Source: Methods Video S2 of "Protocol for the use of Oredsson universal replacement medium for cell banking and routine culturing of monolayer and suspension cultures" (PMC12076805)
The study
The authors describe how to thaw, culture, passage and freeze cells in OUR medium, an open-formula medium without animal-derived products such as fetal bovine serum. They try it on adherent lines (VERO, A549) and, in a modified form, on suspension cells.

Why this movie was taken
Cells are usually checked only at single time points, so the authors filmed them for several days. These are VERO cells (green monkey kidney, adherent) in OUR medium in which human serum albumin from blood is replaced by a recombinant human one (Recombumin). A companion movie uses the blood-derived albumin. This is a single phase contrast view, without fluorescent markers, from an M3 holographic microscope with a 10X objective. The caption states one image every 10 min for 72 h; the file has 460 frames, which would be about 76 h at that interval, so the exact timing is unsure. No clock, label or scale bar is visible in the supplied frames. The identification rests on the caption and file order.

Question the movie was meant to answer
How do VERO cells behave over several days in this medium with recombinant albumin?

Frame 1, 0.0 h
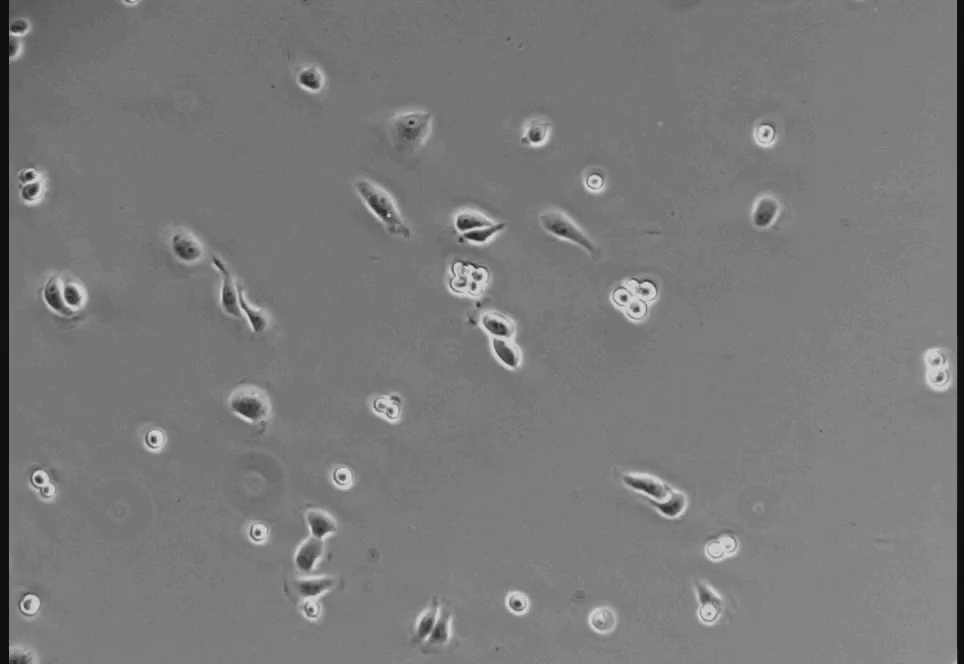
VERO cells are kidney epithelial cells that must grip a surface to grow: integrins bind adhesive proteins on the plastic, actin pushes the cell edge outward, and anchorage together with growth factor signals lets the cell enter the division cycle. Serum normally supplies adhesion proteins, growth factors and albumin, which carries lipids and buffers the cells against toxic compounds. Here a defined medium has to do that work with recombinant albumin, so the movie tests whether the cells can spread, migrate, divide and eventually build an epithelial sheet.

At the start the population is sparse and unevenly anchored. Some cells have already adhered and polarised into spindle or teardrop shapes, thin enough to look dark, a few with a drawn-out tail that suggests migration. Others, alone or in clusters of two to about six, remain round and bright-rimmed because they are thick and barely spread. These are probably still settling after passage, with the clusters perhaps incompletely separated, but a single frame cannot exclude dying cells or, for single ones, mitosis. Several attached cells sit in close pairs, which could be recent sisters or neighbours that met. Most of the surface is still empty, so contact with neighbours should restrain few cells for now.

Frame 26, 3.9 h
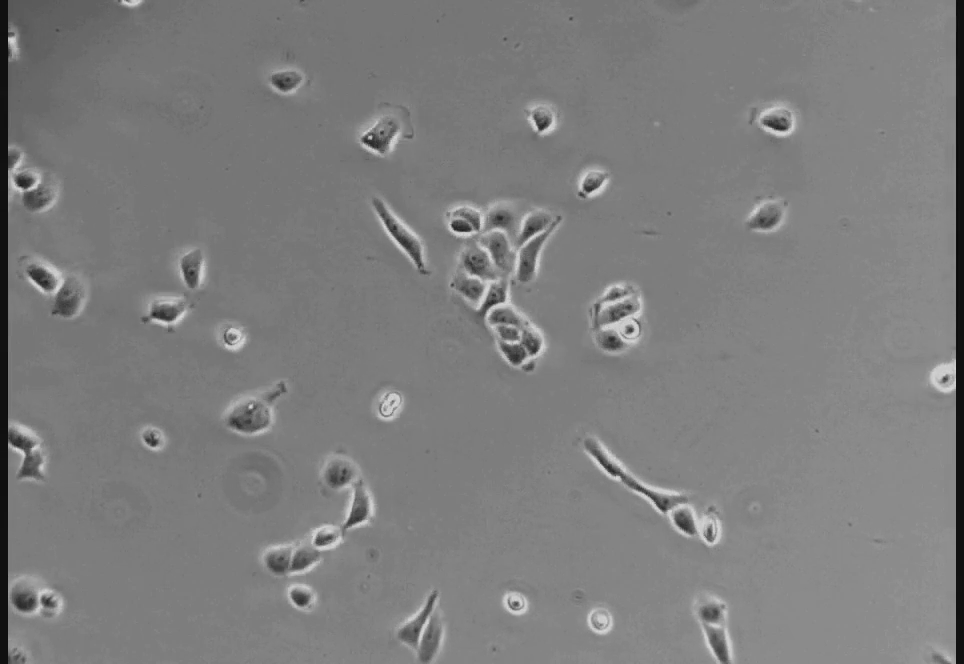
Most of the round cells were indeed still settling, while a few attached cells already divide. The settling cells gain adhesion and flatten, dimming their bright rims as they thin. The six-cell cluster starts to open at about 0.6–0.8 h, when one cell slips out of it, and is largely spread by 2.7 h. As its cells spread outward, neighbours above and below join, forming an island of roughly a dozen cells by 3.9 h. The four-cell cluster follows more slowly, with one cell still round. Integrin anchorage probably lets actin push the edges out, while cadherin contacts may hold meeting cells together; neither is labelled here.

The lower pair that joins the island becomes four cells by division. One member rounds at 0.3 h and three cells lie there by 0.5 h; its companion rounds at about 1.4 h and is a doublet by 1.9 h. At the island's upper edge a third cell rounds at 3.1 h and is two by 3.5 h. These cells probably entered the cycle before filming, so completed mitosis does not yet show that the medium starts new cycles.

Isolated cells extend and retract tails or broad lamellae within an hour, and some pairs part and regroup, so early contacts are reversible. Two single cells and one small doublet stay round, and an attached cell left of centre rounds up again by 3.9 h, from loosened adhesion, stress or approaching mitosis.

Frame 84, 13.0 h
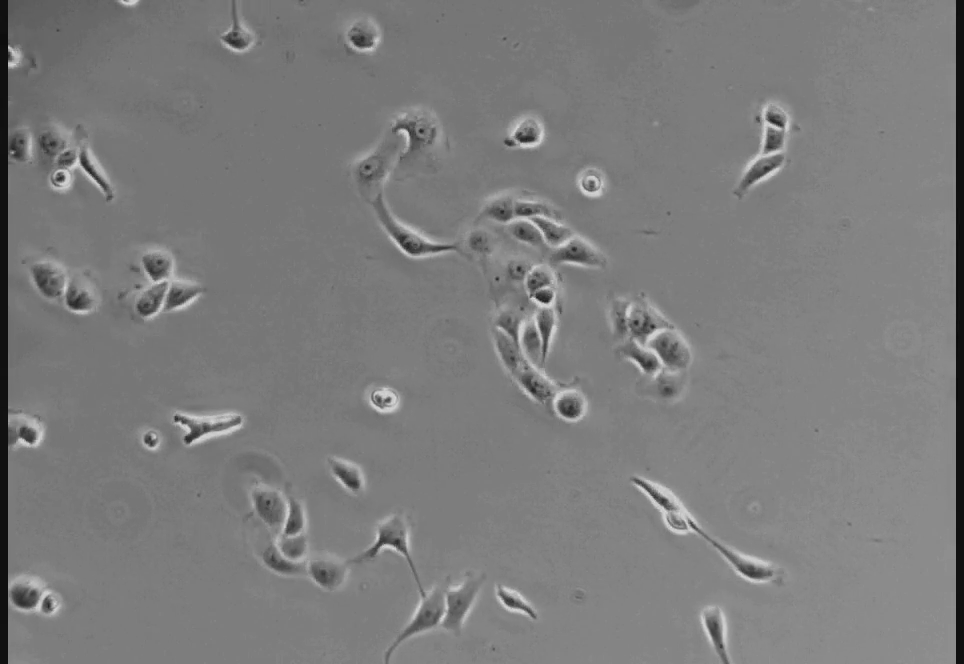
Division is now unmistakable in an isolated cell. At the upper right, one of two single cells draws in and rounds up by 11.5 h, pinches into a round doublet by 11.8 h and flattens as two joined daughters by 12.4 h, which then touch the second cell. Mitotic rounding, cytokinesis and first respreading thus take about an hour. The former four-cell cluster divides too: its round member flattens by about 10 h without splitting, but a neighbour that was already spread then draws in and becomes two small cells by 11.0 h. A cell in the island's upper rim probably does the same at about 7.1 h.

The main island spreads without tightening into a sheet. Its inner cells become very thin while rim cells elongate and slide along one another, so traction on the plastic probably still competes with immature cadherin junctions. Chance encounters enlarge it: a spindle cell keeps touching its edge, and a cell that left a chain by 6.9 h meets its lower tip.

Recovery remains uneven. The rounded cell left of centre respreads by about 10 h without evident division, favouring loosened adhesion, whereas the bright doublet never spreads and is probably nonviable.

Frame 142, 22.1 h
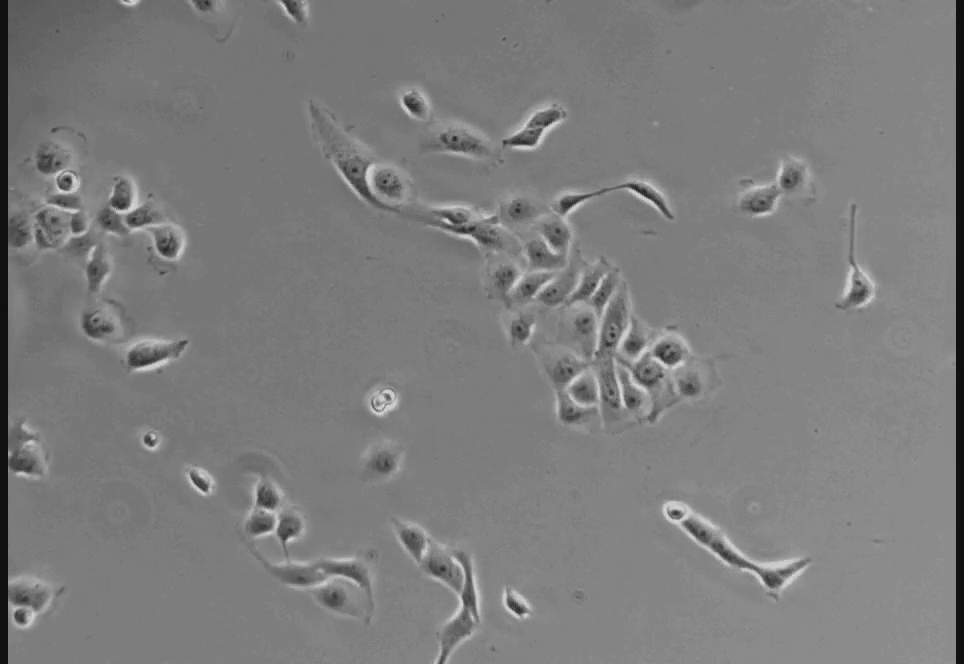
The two central groups have fused and are starting to behave like epithelium. The island's lower tip meets the former four-cell cluster by about 17.6 h; by 22.1 h their cells lie side by side as polygons and columns, with few gaps and thin lamellae along the free edge. Strengthening cadherin junctions and shared actin tension probably now favour cohesion over individual migration. Merging explains most of the island's gain, but a cell on its lower rim also rounds at 18.0 h and splits by 18.4 h.

Cells divide all over the field. At the top edge one rounds at 16.9 h, is a doublet by 17.3 h, and its daughters crawl apart until their thin bridge parts by about 18.5 h, probably abscission. Above the island, a spread single cell rounds at 19.6 h, its daughters overlap by 20.2 h, and a closely joined pair spreads from 20.7 h. The lower-left group and the right-hand chain each show a doublet at about 21.2 h. On the left, one of a trio splits at about 14.1 h; with an arriving neighbour this makes five cells, which join a larger colony.

Recovery can be very late: the bright round cell beside the island spreads only around 17.6 h, then elongates and reaches its edge, whereas the bright doublet remains unspread. The upper-right trio separates, so small groups still cohere weakly.

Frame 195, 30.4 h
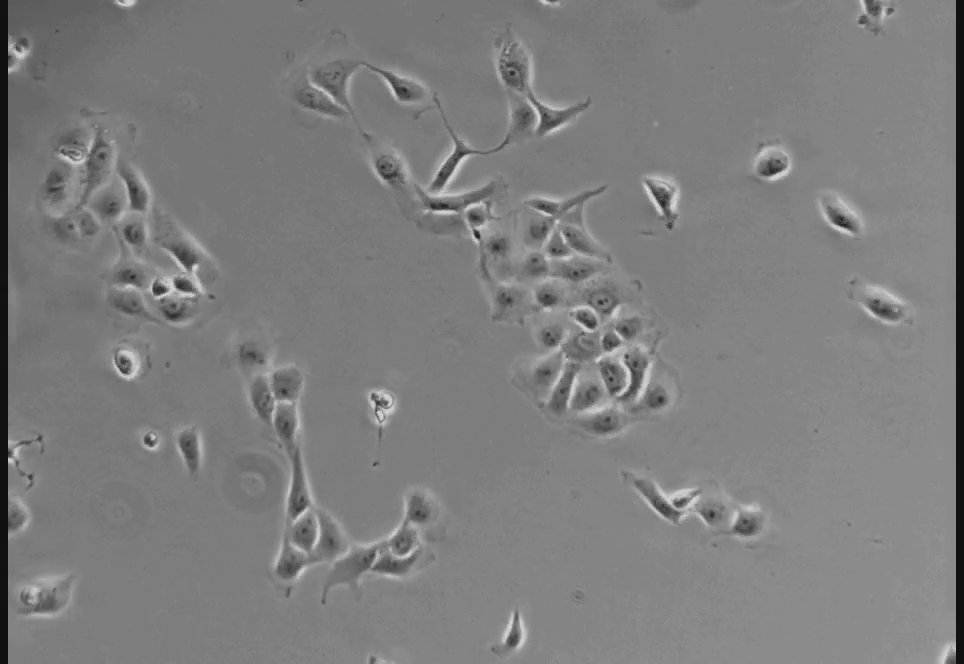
The main island is remodelling into a more compact epithelial patch. Its long columns give way to polygons, and by 30.4 h several small, bright-bordered cells crowd its lower centre, with thin lamellae around the rim. Junctional tension probably holds the patch together while neighbours exchange places; divisions inside may contribute, but I cannot trace them.

At the tip of its upper-left branch, a cell rounds at about 27.3 h, splits by 27.8 h, and its daughters flatten by about 28.4 h, so four spread cells replace three. Another division helps build the lower network: between the two lower groups a cell rounds at 23.4 h, is a doublet at 23.7 h, and its daughters spread just before the groups join by 24.9 h. In the left colony a cell rounds at 30.1 h and is pinching in two at 30.4 h.

Cohesion remains weak at the edges: an elongated cell stretches outward, moves its body along its tail and breaks free after 29.0 h. Cells migrating from the left extend the lower chain. The three upper-right cells remain three since 13.0 h, so cycling is uneven. The unspread doublet shrivels and trails a thread, strengthening the reading that it was nonviable.

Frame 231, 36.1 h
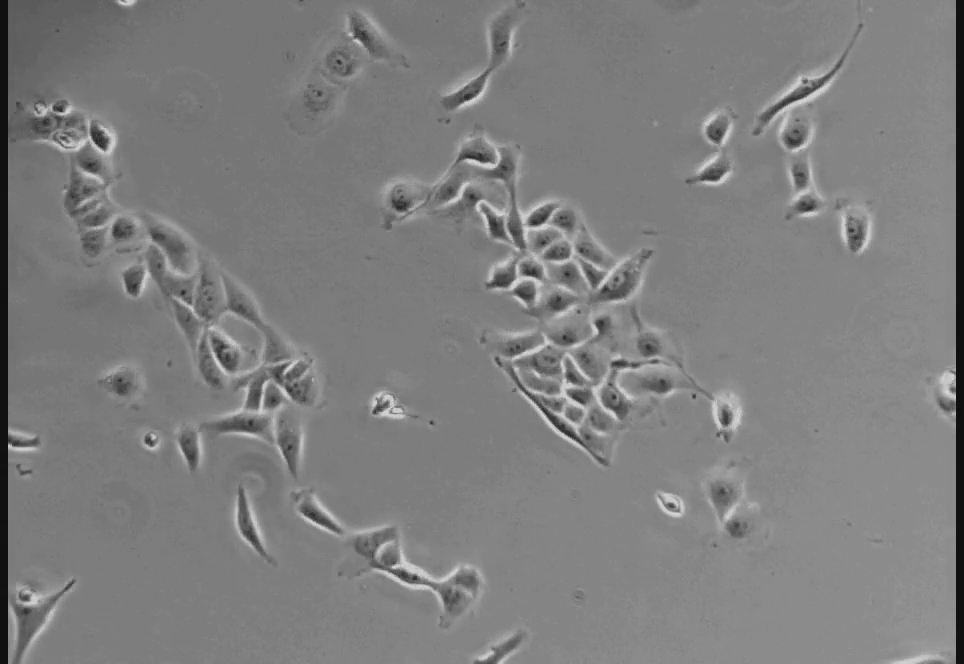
The long-undivided cells now divide, showing that cells that had stayed single for many hours can still cycle. The isolated triangular cell right of the island rounds up by 32.3 h, is a doublet from 32.8 h, and respreads as two daughters still joined by a thin bridge at 34.2 h; by 35.1 h they are apart. Mitotic release of adhesion, cytokinesis, respreading and final separation thus take about three hours. Nearby, one of the three upper-right cells rounds at 31.2 h, splits by 31.5 h and lies as an elongated pair by 32.3 h. Inside the island's left flank a cell draws in at 34.5 h and is two round bodies by 34.9 h, flattening among its neighbours within an hour, so proliferation contributes to the smaller, more crowded polygons. The left colony shows a similar split at about 34 h.

Cohesion is still contested. One rim cell stretches out from 31.4 h and carries its body away, its tail still anchored in the island, while a spindle cell leaves the lower right group and aligns along the island's edge. On the left, migrating colony cells meet the chain by about 33 h, forming a band around an open gap, but the chain's lower end breaks off by 36.1 h. Traction probably still overcomes young junctions.

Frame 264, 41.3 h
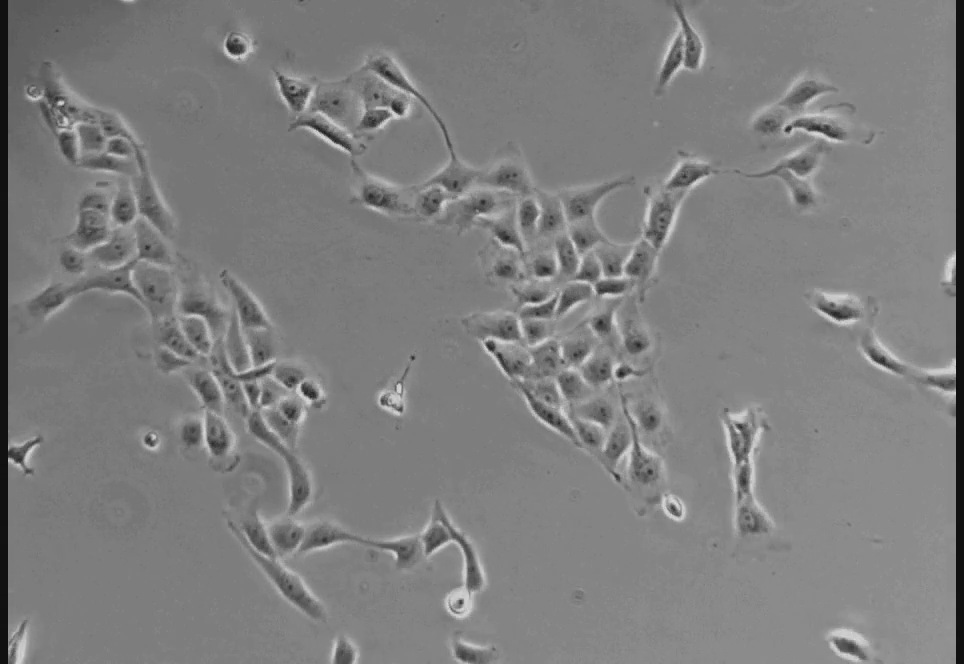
The population is shifting from separate groups toward a connected, still porous epithelial network. On the left, cells spread into the band's open gap and close it by 37.8 h. The upper colony pulls away around 38.6 h but is touching the band again by 41.3 h; below, cells stretching from both sides reconnect the detached chain by about 40.5 h. Traction still breaks young junctions, but motility soon brings free edges back together.

The main island gains reach in the same way. From its right rim, a cell draws out into a long strand that touches the upper-right group by 38.6 h, loses contact, then reconnects. Its upper-left branch joins the broad trio, eventually enclosing a gap between two bridges.

Division adds cells in nearly every group. The upper colony shows splits at about 36.4 and 37.4 h, the band at 37.2 and 41.1 h. A trio member rounds at 39.2 h and is two by 39.7 h. In the upper-right group one cell rounds at 37.5 h, splits at once and its daughters respread, while a neighbour rounds late, near 40 h, and flattens undivided, so rounding alone does not prove mitosis. A bright round cell at the lower chain's tip may be entering mitosis or merely losing adhesion.

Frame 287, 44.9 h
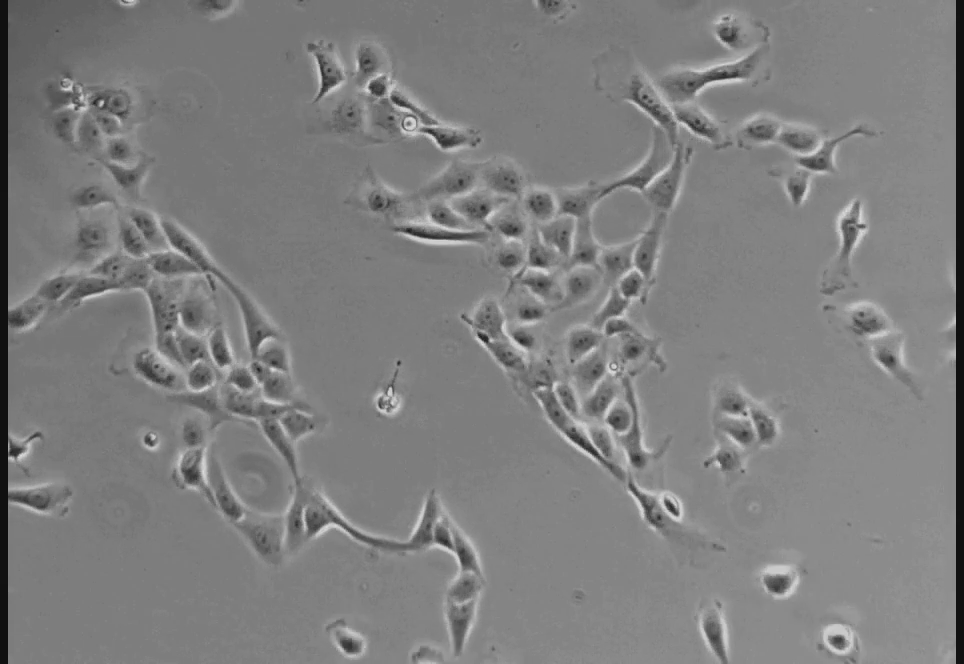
The network keeps rewiring: cells make, lose and exchange contacts within hours. The upper-left trio's strand to the main island snaps by 41.9 h, and one of its cells stretches across instead, lets go by 44.2 h and lies along the island's edge, a transfer between colonies. A round single cell above them spreads by 42.5 h and joins the trio's group. On the right, the island's arm loses the upper-right group but meets a migrating pair by about 43.0 h.

Traction also opens the sheets. The island's middle loosens into gaps, so its earlier compaction was reversible. On the left, a spindle cell pulls itself up the band's flank and bridges to its upper part by 44.2 h, while cells below close a ring around bare plastic. Weak junctions probably stretch and slip more easily than they hold.

The round cell at the lower chain's tip was in mitosis: it splits into a doublet by 41.6 h, and its daughters flatten along the tip by about 42 h. A cell inside the band also draws in at 42.5 h and is a bright doublet by 42.8 h, so sheets gain cells even while they stretch.

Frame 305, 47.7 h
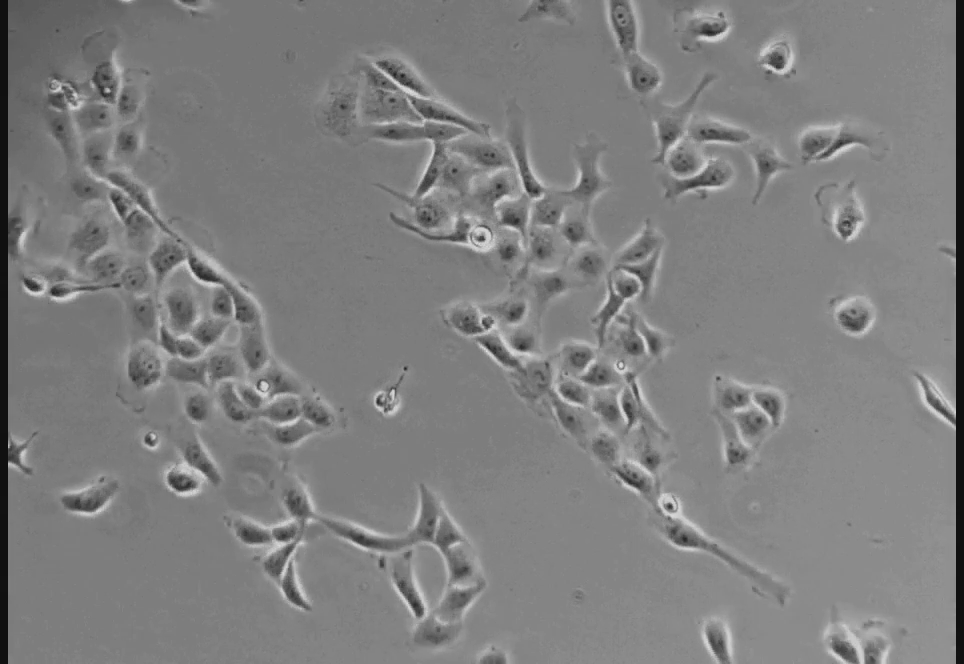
Contacts continue to turn over, and here a mitosis itself breaks a link. In the ring below the left band, the cell forming its lower side draws in and splits in two at 46.6 h; the daughters recoil to opposite sides and the ring opens at once. They crawl back together by about 47.2 h, but the closure lasts under half an hour: the right-hand strand lets go of the band and the left limb gives way, so by 47.7 h the ring is open and the lower chain is separate. A dividing cell that lets go of the plastic is probably a weak point in a chain under tension.

Traction redistributes cells elsewhere. The island's right arm first loses its lower anchor, opening the loop it enclosed by 46.3 h, then thins and snaps by 47.2 h; its outer cells pull back into the upper-right group. The broad upper-left group meanwhile rejoins the island by about 46.3 h, so the same colony loses one bridge as it gains another. The left band consolidates as its cells spread and slide into the slit beside the stretched flank cells, packing into polygons by 47.2 h.

At the island's lower tip, one cell sends a long protrusion over bare plastic, but the bright body beside it stays unspread, arguing against ordinary mitosis.

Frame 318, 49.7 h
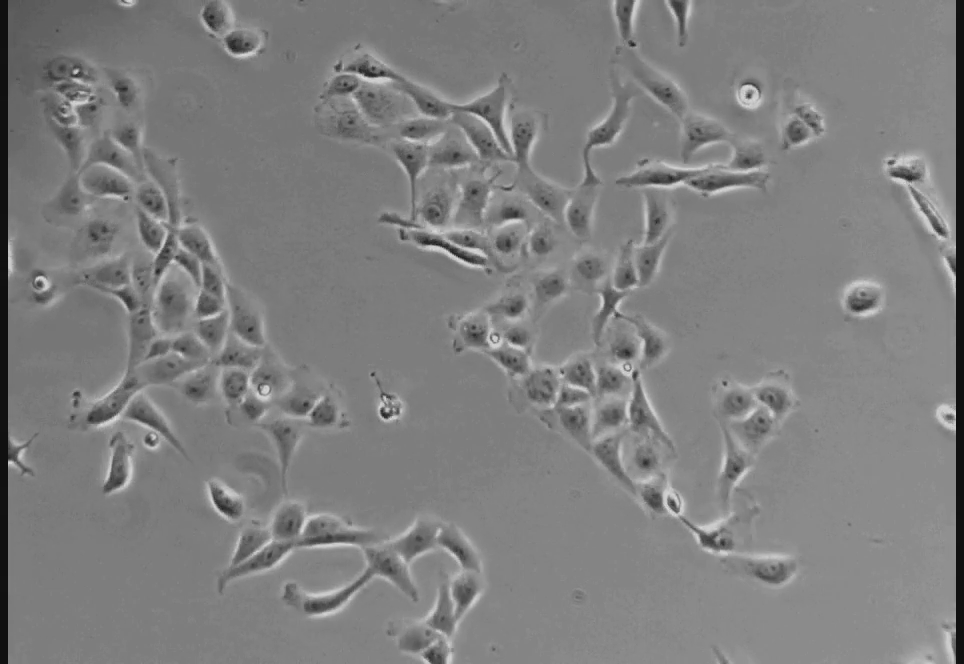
Dividing and migrating cells keep rebuilding the network. On the main island's left flank, a cell that had gradually rounded up becomes a tight doublet by 47.8 h, and two slender cells lie side by side there by 49.7 h. The daughters thus respread within about two hours, apparently without leaving the colony. A single spindle cell at the upper right rounds by 49.4 h, possibly to divide.

Contacts lost earlier are re-formed. An island cell stretches upward until it reaches the upper-right group, whose cells elongate end to end. The lower tip meets an incoming migrant around 48.3–48.6 h, separates, then comes close to it again as the small right-hand group extends toward the same spot.

On the left, a corner cell crawls outward behind a ruffling edge, probably drawing the band's flank into a limb. Below, a touching pair stretches a tether that parts by 49.7 h: one cell stays with the band, the other crawls away. A band cell's tail reaches the lower chain from about 48.3 h, but remains thin.

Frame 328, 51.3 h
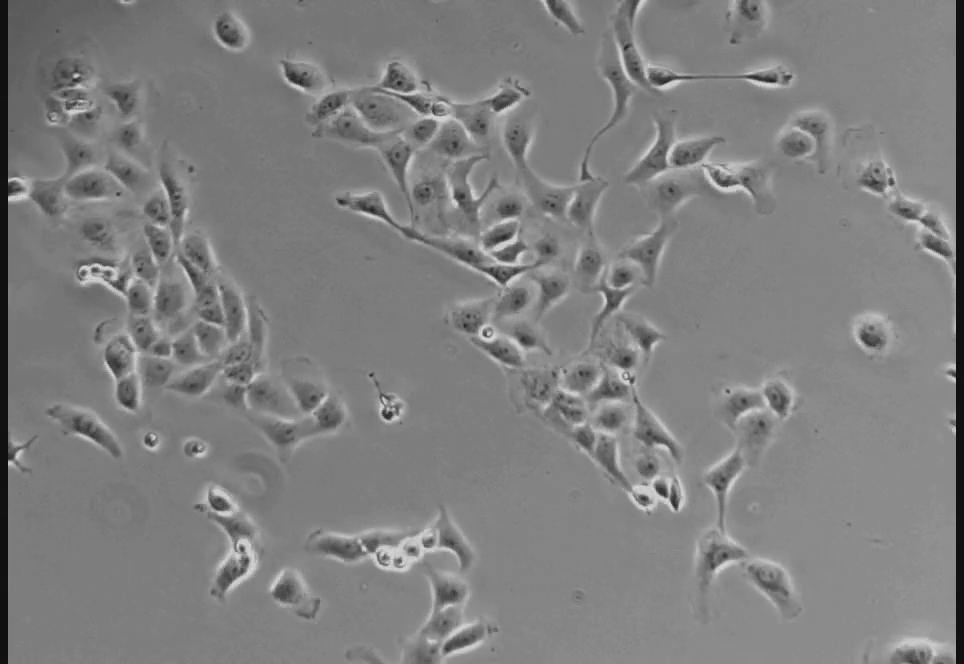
A wave of mitoses now passes through several groups at almost the same time. The upper-right cell that rounded at 49.4 h is a doublet by 50.0 h, and its daughters spread in opposite directions from 50.8 h, leaving a long, thin bridge by 51.3 h. Traction on the plastic probably pulls the sisters apart before abscission is complete. Inside the main island, a cell draws in around 50.5 h and has split by 50.8 h. On the band's left flank one rounded cell is a doublet by 50.8 h and four small round bodies lie there by 51.1 h; in the lower chain two neighbours round at 51.1 h and four such bodies follow at 51.3 h. Paired beads appearing within minutes fit neighbouring cytokineses better than death. A lower-left cell also becomes a doublet at 51.1 h.

Contacts elsewhere give way. The band's tail lets go by 50.0 h, the lower chain splits by 50.5 h, and the band's lower-left limb recoils between 51.0 and 51.3 h, stranding one cell; release this fast suggests stored tension. The migrant leaves the island's tip and links the small right-hand group to another cell.

